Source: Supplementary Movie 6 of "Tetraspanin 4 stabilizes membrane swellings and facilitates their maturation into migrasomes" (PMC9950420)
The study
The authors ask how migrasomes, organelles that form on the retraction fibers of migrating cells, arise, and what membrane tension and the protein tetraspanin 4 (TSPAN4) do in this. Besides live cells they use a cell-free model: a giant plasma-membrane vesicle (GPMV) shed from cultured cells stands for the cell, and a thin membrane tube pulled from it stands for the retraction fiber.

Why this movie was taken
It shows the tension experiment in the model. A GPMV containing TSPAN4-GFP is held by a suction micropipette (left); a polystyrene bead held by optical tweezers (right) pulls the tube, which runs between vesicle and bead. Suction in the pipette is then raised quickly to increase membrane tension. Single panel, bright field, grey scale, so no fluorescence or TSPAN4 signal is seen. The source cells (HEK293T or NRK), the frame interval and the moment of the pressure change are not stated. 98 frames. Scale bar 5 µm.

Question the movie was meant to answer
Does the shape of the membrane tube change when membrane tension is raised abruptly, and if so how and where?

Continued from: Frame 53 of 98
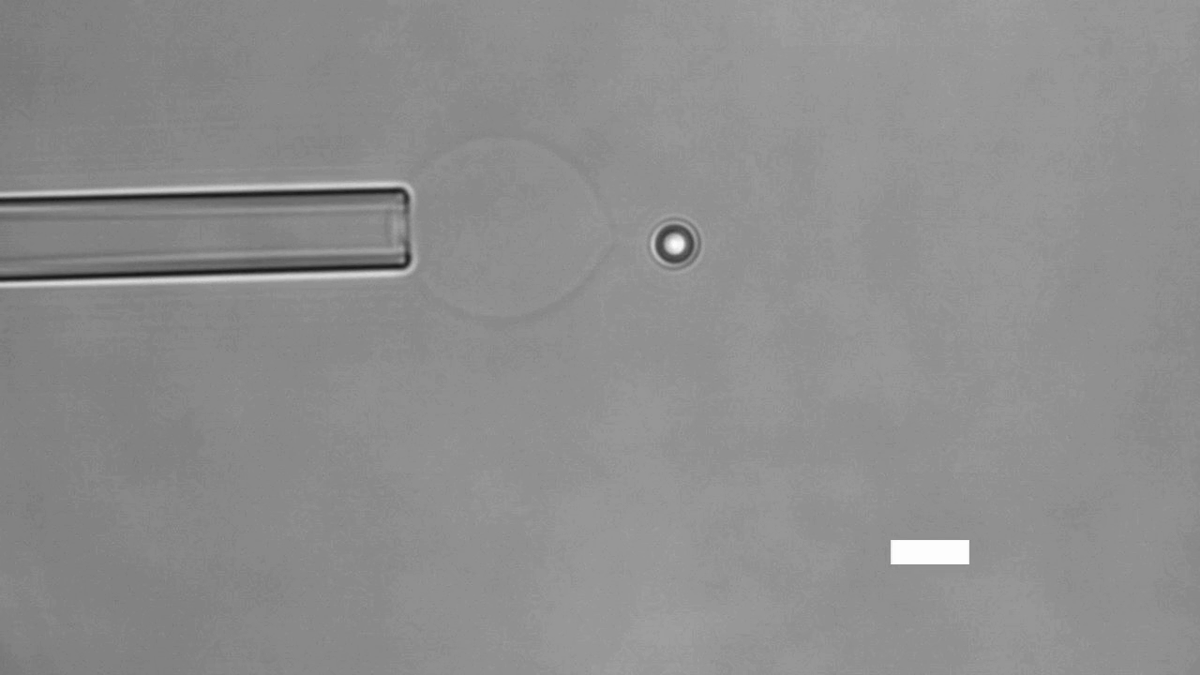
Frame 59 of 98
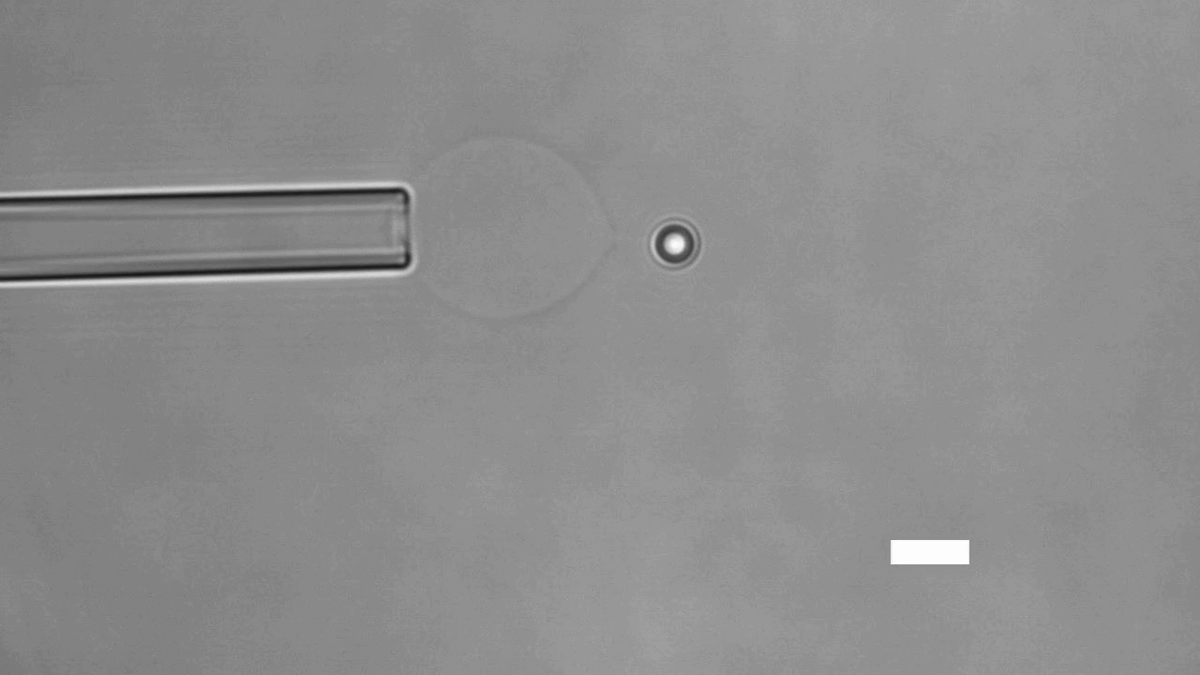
The vesicle remains slack under the same point load, with no visible response to raised suction over these six frames. Its pole facing the bead keeps its conical taper, and the tip still ends about 2 µm short of the bead, with the faint tube across the gap. The body keeps its width and its seat on the pipette mouth, and the bead does not shift in the trap. Membrane area outside the pipette and pulling force are therefore probably unchanged, within what bright field can detect.

The cone has kept its shape and length since the first frame, so there is no sign of membrane steadily flowing into a growing tube. No swelling is seen across the gap, and the tube's response to tension is still untested.

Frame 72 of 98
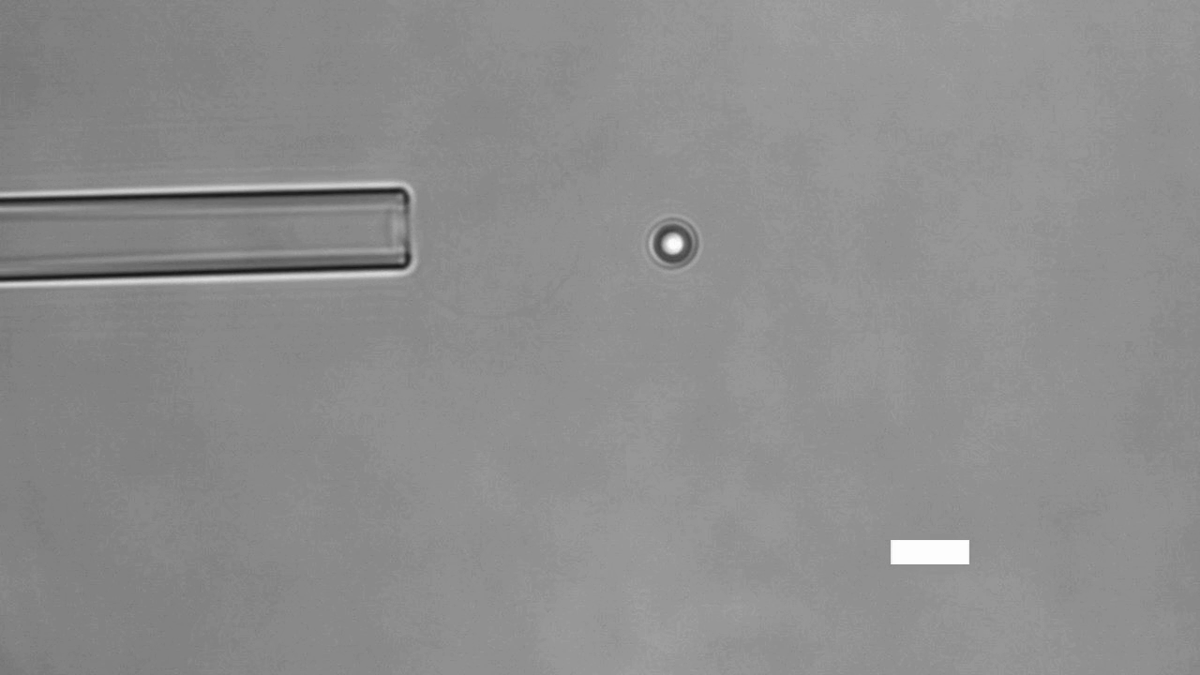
The vesicle is abruptly tightened between frames 62 and 63, within one frame step. Its cone retracts by about 2 µm and the body becomes an almost perfect circle of about 5.9 µm radius, now seen as a very faint, thin outline. In the same step a curved membrane cap appears inside the pipette, about 7.5 µm behind its mouth, where none was resolved before. The bead jumps 0.16 µm toward the vesicle, and at frame 72 it still sits about 0.15 µm closer. Together these fit a sudden rise in suction that pulls in spare membrane and makes the tube pull harder. In similar vesicles a suction jump also gives a step in the force on the bead (PMC11900186). A broken tube should have let the bead move the other way, so the tube has probably survived.

The loss of contrast probably reflects the vesicle's midplane moving out of focus, as the bead's image also changes slightly in that step while the pipette stays sharp; some leakage cannot be excluded. The tube must now span about 4 µm, but the faint strand seen before is no longer detectable and no swelling stands out, so its shape is unknown.

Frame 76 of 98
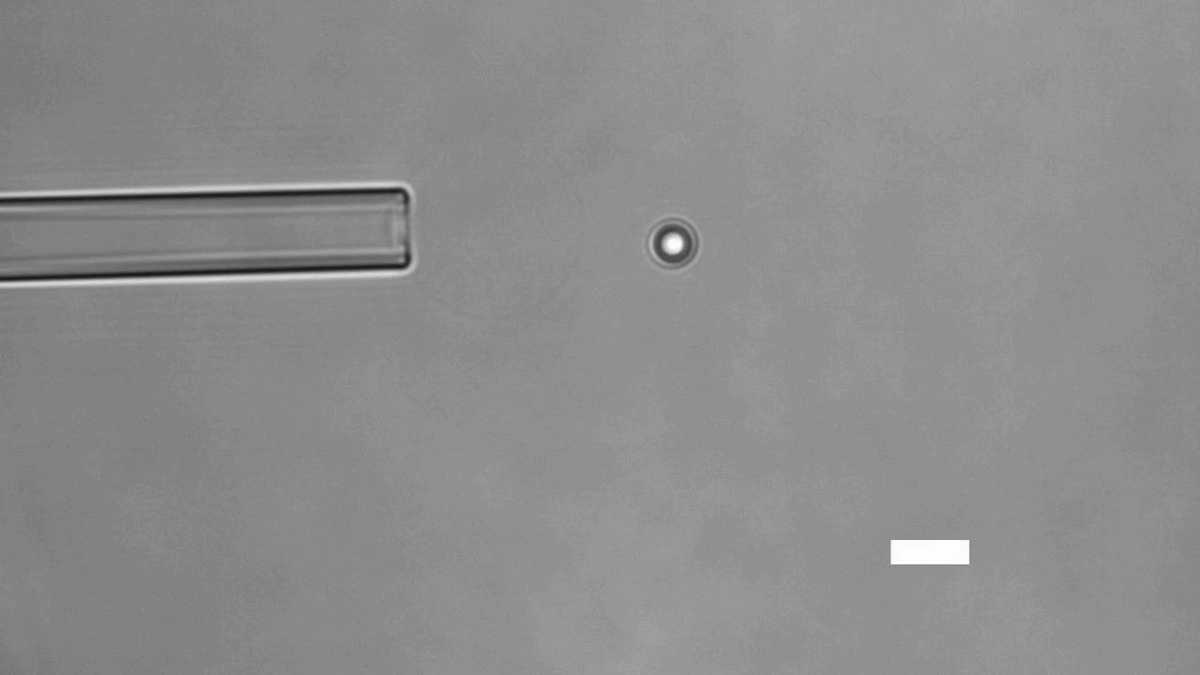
The vesicle holds the tightened state it entered between frames 62 and 63, with no further change over these four frames. Its faint outline, traced by averaging the frames, is still a full rounded margin of the same radius without a cone, and the membrane cap inside the pipette has not moved. Suction therefore seems to have reached a new balance rather than drawing the vesicle in steadily. A vesicle leaking its contents under suction should keep moving inward, so the still cap and constant radius favour a membrane that has stayed sealed.

The bead also stays about 0.14 µm closer to the vesicle than in the slack state. If its shift reflects a harder pull, a broken tube should have let it spring back away from the vesicle, so its staying put favours a surviving link under a nearly steady load. No tube or swelling is resolved in the gap, so the tube's shape response remains unknown.

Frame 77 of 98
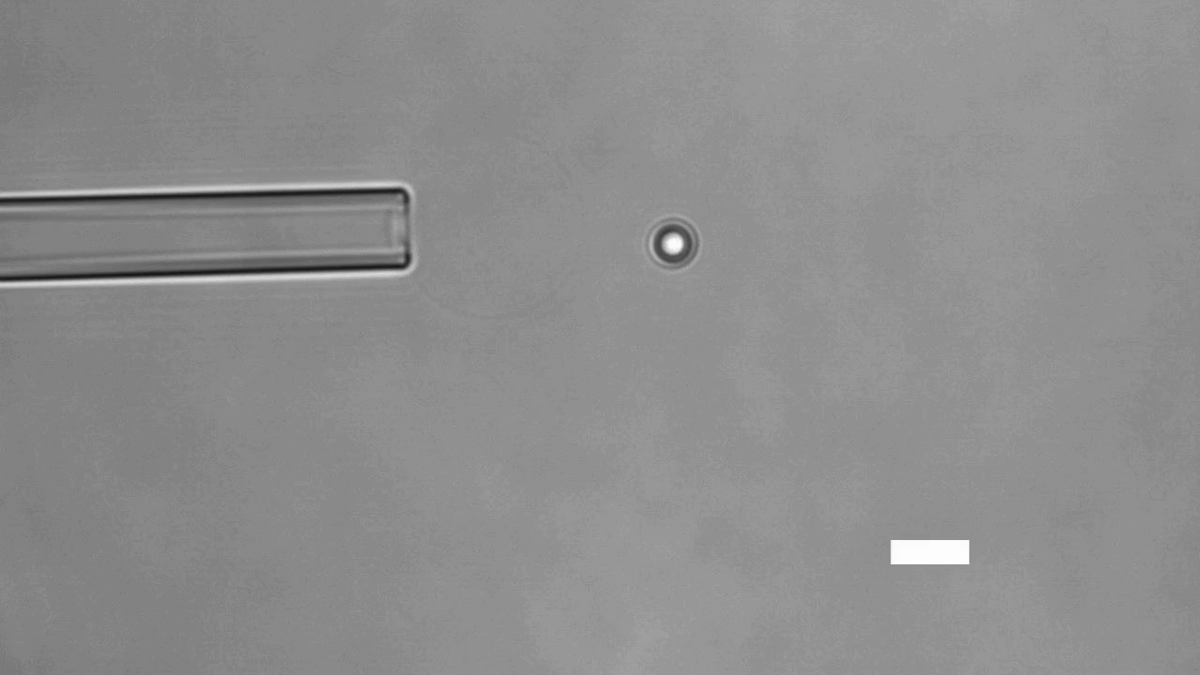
The vesicle shows no further response over this single frame step and stays rounded and faint, as it has been since frame 63. The curved membrane cap inside the pipette stays about 7.5 µm from the mouth and does not advance, although it is barely visible in any one frame. The body outside is therefore not being drawn in quickly.

The bead also keeps its position, so the load on the surviving tube has probably not changed measurably. This fits a new steady balance after a step in tension, in which suction, membrane tension and the enclosed volume hold one another. No tube or swelling is resolved between vesicle and bead, so the tube's shape response remains unknown.

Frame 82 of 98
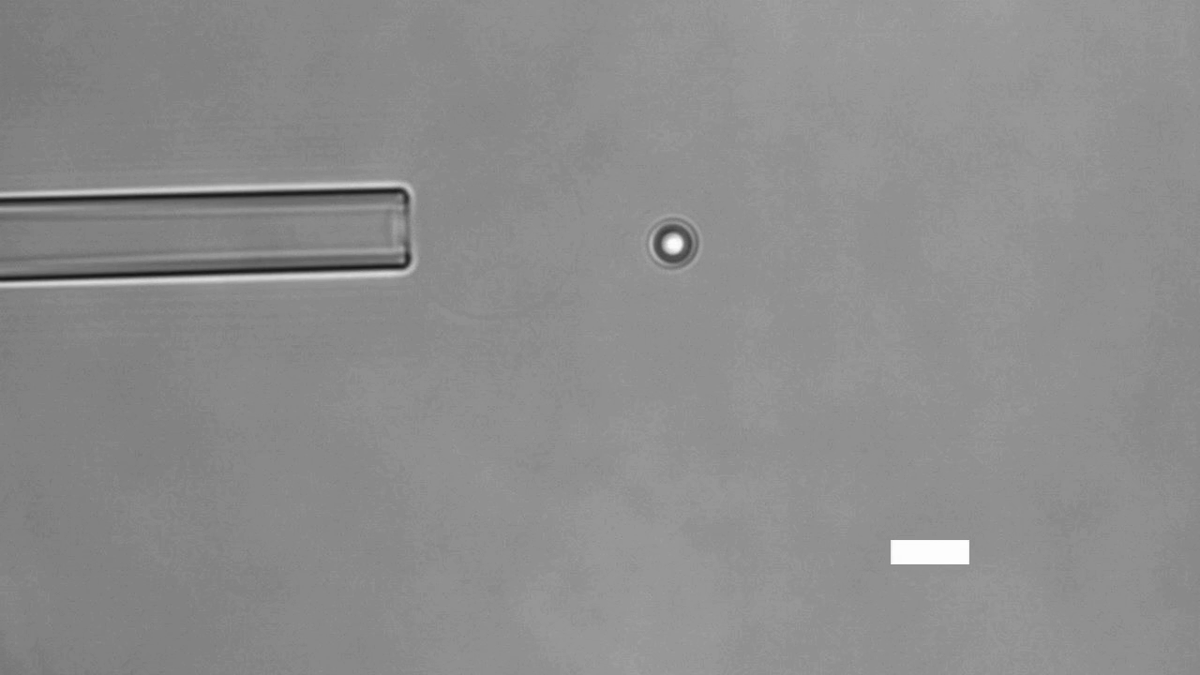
The vesicle shows no new response over these five frames and remains tightened and rounded. Its faint margin keeps the same strength and radius on average, so differences between single frames are noise rather than fading or recovery. The lowest part still lies about 5.5 µm from the pipette axis, close to half the vesicle's original 12 µm width. Most of the body has therefore stayed outside the pipette while a tongue of membrane occupies the pipette's inside, where its cap stays still. Drawing in a little spare membrane and volume can tighten a vesicle while hardly changing its width.

The bead shows no shift beyond its few-nanometre jitter, so neither a sudden release nor a growing pull is evident. The side facing the bead is rounded, with its cone gone, but no tube or swelling is resolved, leaving the tube's shape response unknown.

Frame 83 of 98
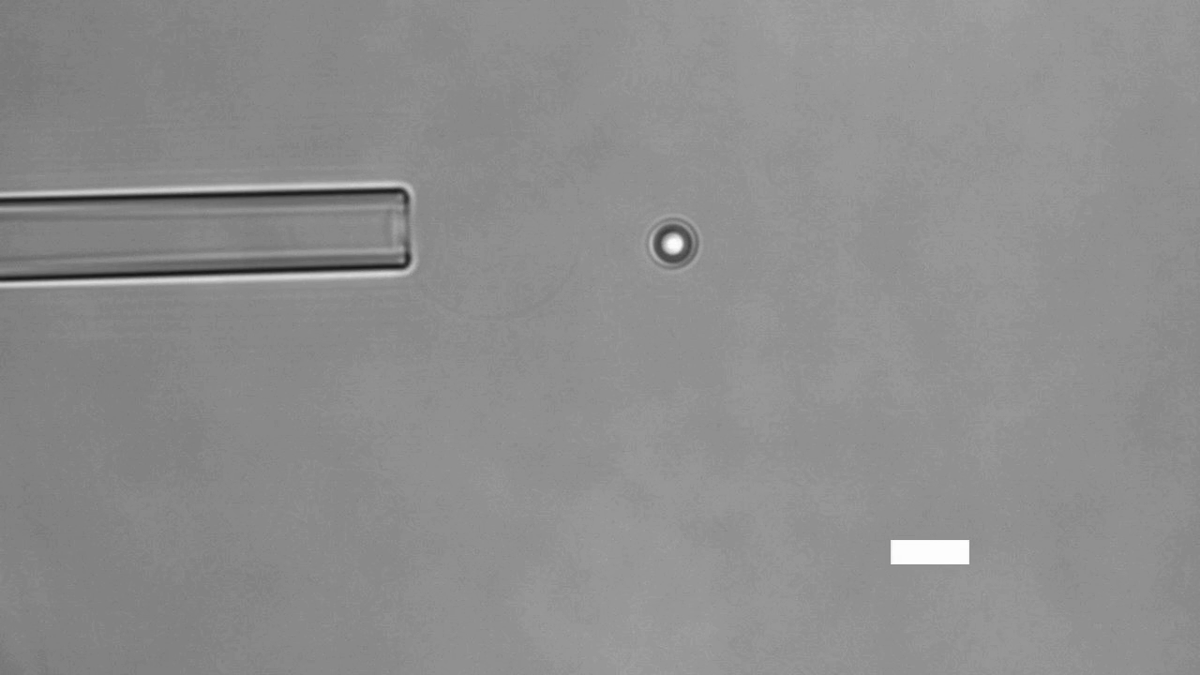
The vesicle remains rounded rather than drawn out, which fits a membrane tightened by suction. Nothing moves over this single frame step. The surviving margin runs from the pipette mouth, under the body and up its bead-facing side, where it steepens as a sphere's edge would, instead of running in a shallow flank toward the bead. It matches the circle of about 5.9 µm radius that the body has kept since frame 63. Its pole lies roughly 4 µm from the bead, against about 2 µm in the slack state, so the cone has retracted and the tube has had to lengthen.

A body that holds this shape argues against collapse, and together with the still membrane cap inside the pipette it makes continuing leakage unlikely. The tube across the longer gap is not resolved and no swelling is seen, so its response remains unknown.

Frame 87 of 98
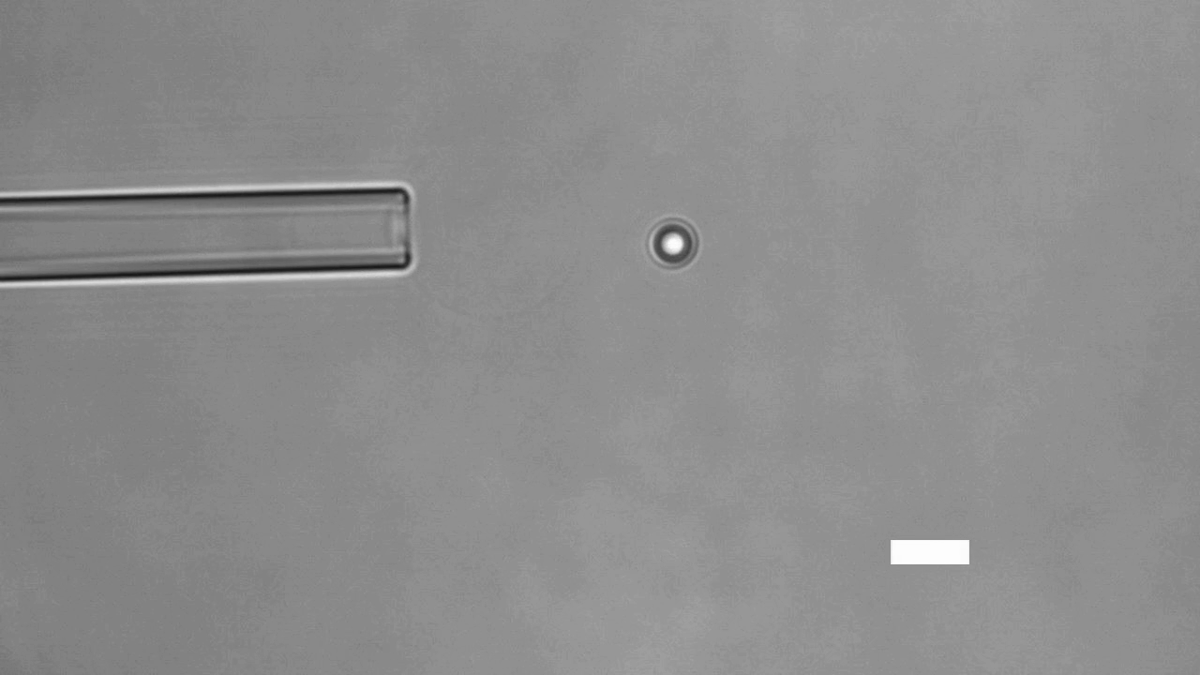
The vesicle shows no new response over these four frames and stays tightened. Its margin is hard to see in a single frame, but averaged with its neighbours it has the same strength and radius as before, with the bead-facing side still rounded. The body has therefore kept its size outside the pipette, and the membrane cap inside the pipette has not moved, so neither shrinkage nor late aspiration is occurring.

The bead holds its position in the trap, still about 0.14 µm closer to the vesicle than before the jump, so no sudden loss or growth of pull is visible. A tube under steady tension would behave this way, whereas an unloaded bead should have moved back past its original place. No tube or swelling is resolved across the gap, and the tube's shape response remains unknown.

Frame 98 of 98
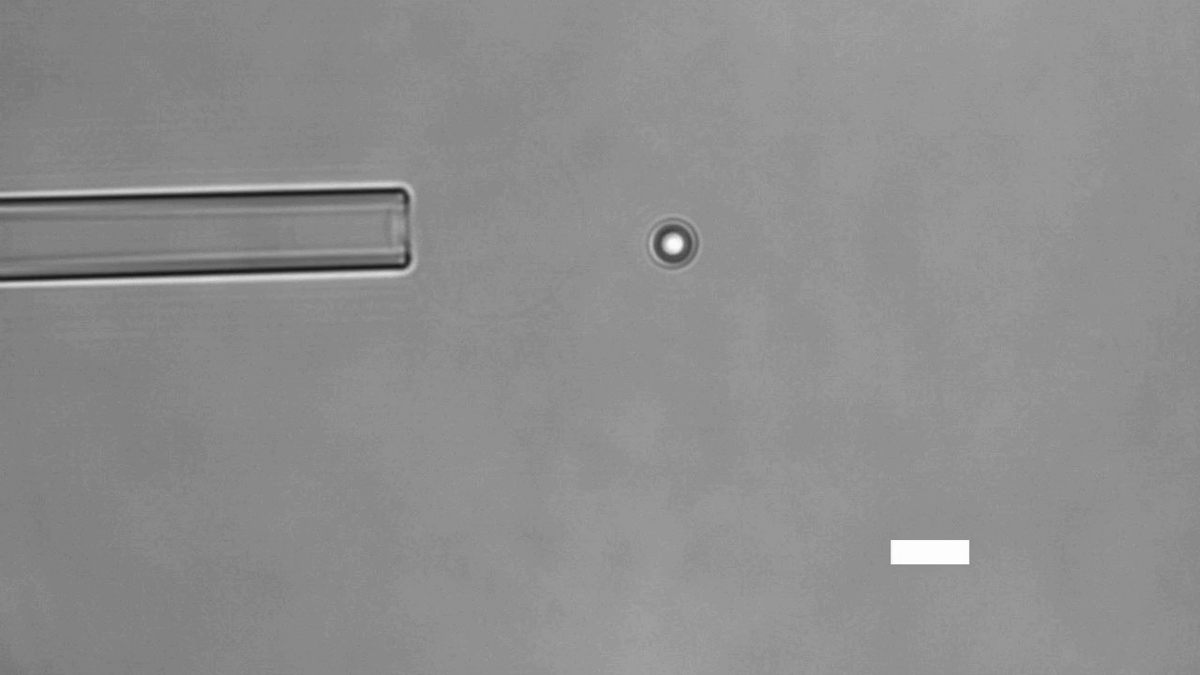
The vesicle ends the movie in the tightened, rounded state it entered between frames 62 and 63, with no new response over these eleven frames. Averaged over them, its margin is a complete bead-facing arc of the same radius, about 5.9 µm, with the cone still gone. The membrane cap also remains about 7.5 µm inside the pipette. A shape this stable fits sustained suction on a sealed vesicle whose spare membrane has been taken up, although slight leakage at the moment of the jump could still have contributed to the lost contrast.

The bead ends 0.14 µm closer to the vesicle than in the slack state, slightly less than just after the jump, so the tube probably still links them and its pull may have eased a little. No tube or swelling is resolved in the gap to the end, even on average. The movie therefore shows the tension jump at the vesicle and its pull on the bead, but not how the tube changes shape. Swellings too small or faint for bright field could exist; locating them and TSPAN4 would need the fluorescence signal.

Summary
The giant plasma-membrane vesicle is cell membrane containing TSPAN4-GFP, without a working actin cortex, so tension, bending stiffness and applied forces set its shape. Pipette suction sets the tension, and the trapped bead pulls on the opposite pole through a tube that stands in for a retraction fiber.

From frame 1 to frame 62, the vesicle stayed about 12 µm across, with its pole drawn into a blunt cone ending about 2 µm short of the bead. Its shape did not change beyond noise, and when frames are averaged a faint, even strand, probably the tube, joins the cone to the bead. This fits slack membrane yielding to a steady point load.

Between frames 62 and 63, in one frame step, the cone retracted by about 2 µm and the body became round, with a radius of about 5.9 µm. A curved membrane cap appeared about 7.5 µm inside the pipette, and the bead jumped 0.16 µm toward the vesicle. Together these are strong evidence for the tension jump. The new state then held to frame 98, with a very faint outline and the bead still 0.14 µm closer. The frame interval is not stated, so durations are unknown.

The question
The movie does not answer whether or where the tube swells. Before the jump the tube is only a faint strand with no visible swelling. Afterwards it must span about 4 µm, twice its earlier length, but neither strand nor swelling stands out from the background, even averaged over frames 63 to 98. The tube may have thinned, but a focus change in the same step could also hide it. Absence of visible swellings is not evidence against them, because small ones could lack contrast in bright field. A review describes such tension jumps as making tubes pulled from these vesicles pearl into swellings (PMC7617726), which these frames neither confirm nor contradict.

What the movie does show is that the vesicle was tightened and that the tube very probably survived and pulled harder on the bead. Fluorescence of TSPAN4-GFP along the tube would be needed to see its shape.

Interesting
First, the cone persists unchanged through 62 frames and is lost in a single step as a membrane cap appears inside the pipette. The cone could be a local gauge of tension, broad when the membrane is slack. Confidence is high for the persistence and retraction and moderate for the gauge. How far the cap advanced is unknown, because no earlier cap was resolved. Membrane dye imaging during calibrated suction steps would test it.

Second, the bead moves toward the vesicle, along the line of the tube, and keeps most of this shift. A broken tube would have released it the other way, so the link probably survived. The shift then eases from 0.16 to 0.14 µm, mostly within a few frames, perhaps as lipid flows into the lengthened tube. Confidence is moderate for the harder pull and low for the cause of the easing. Calibrated force recording, followed by deliberately cutting the tube, would decide.

Third, the outline loses most of its contrast in the same step and does not regain it. The bead's image also changes slightly, so the vesicle and bead probably moved a little along the viewing axis. Leakage through a pore is less likely, because radius and cap then stay still under suction, but a brief pore that resealed is possible. A soluble dye trapped inside and a focus series would separate these.

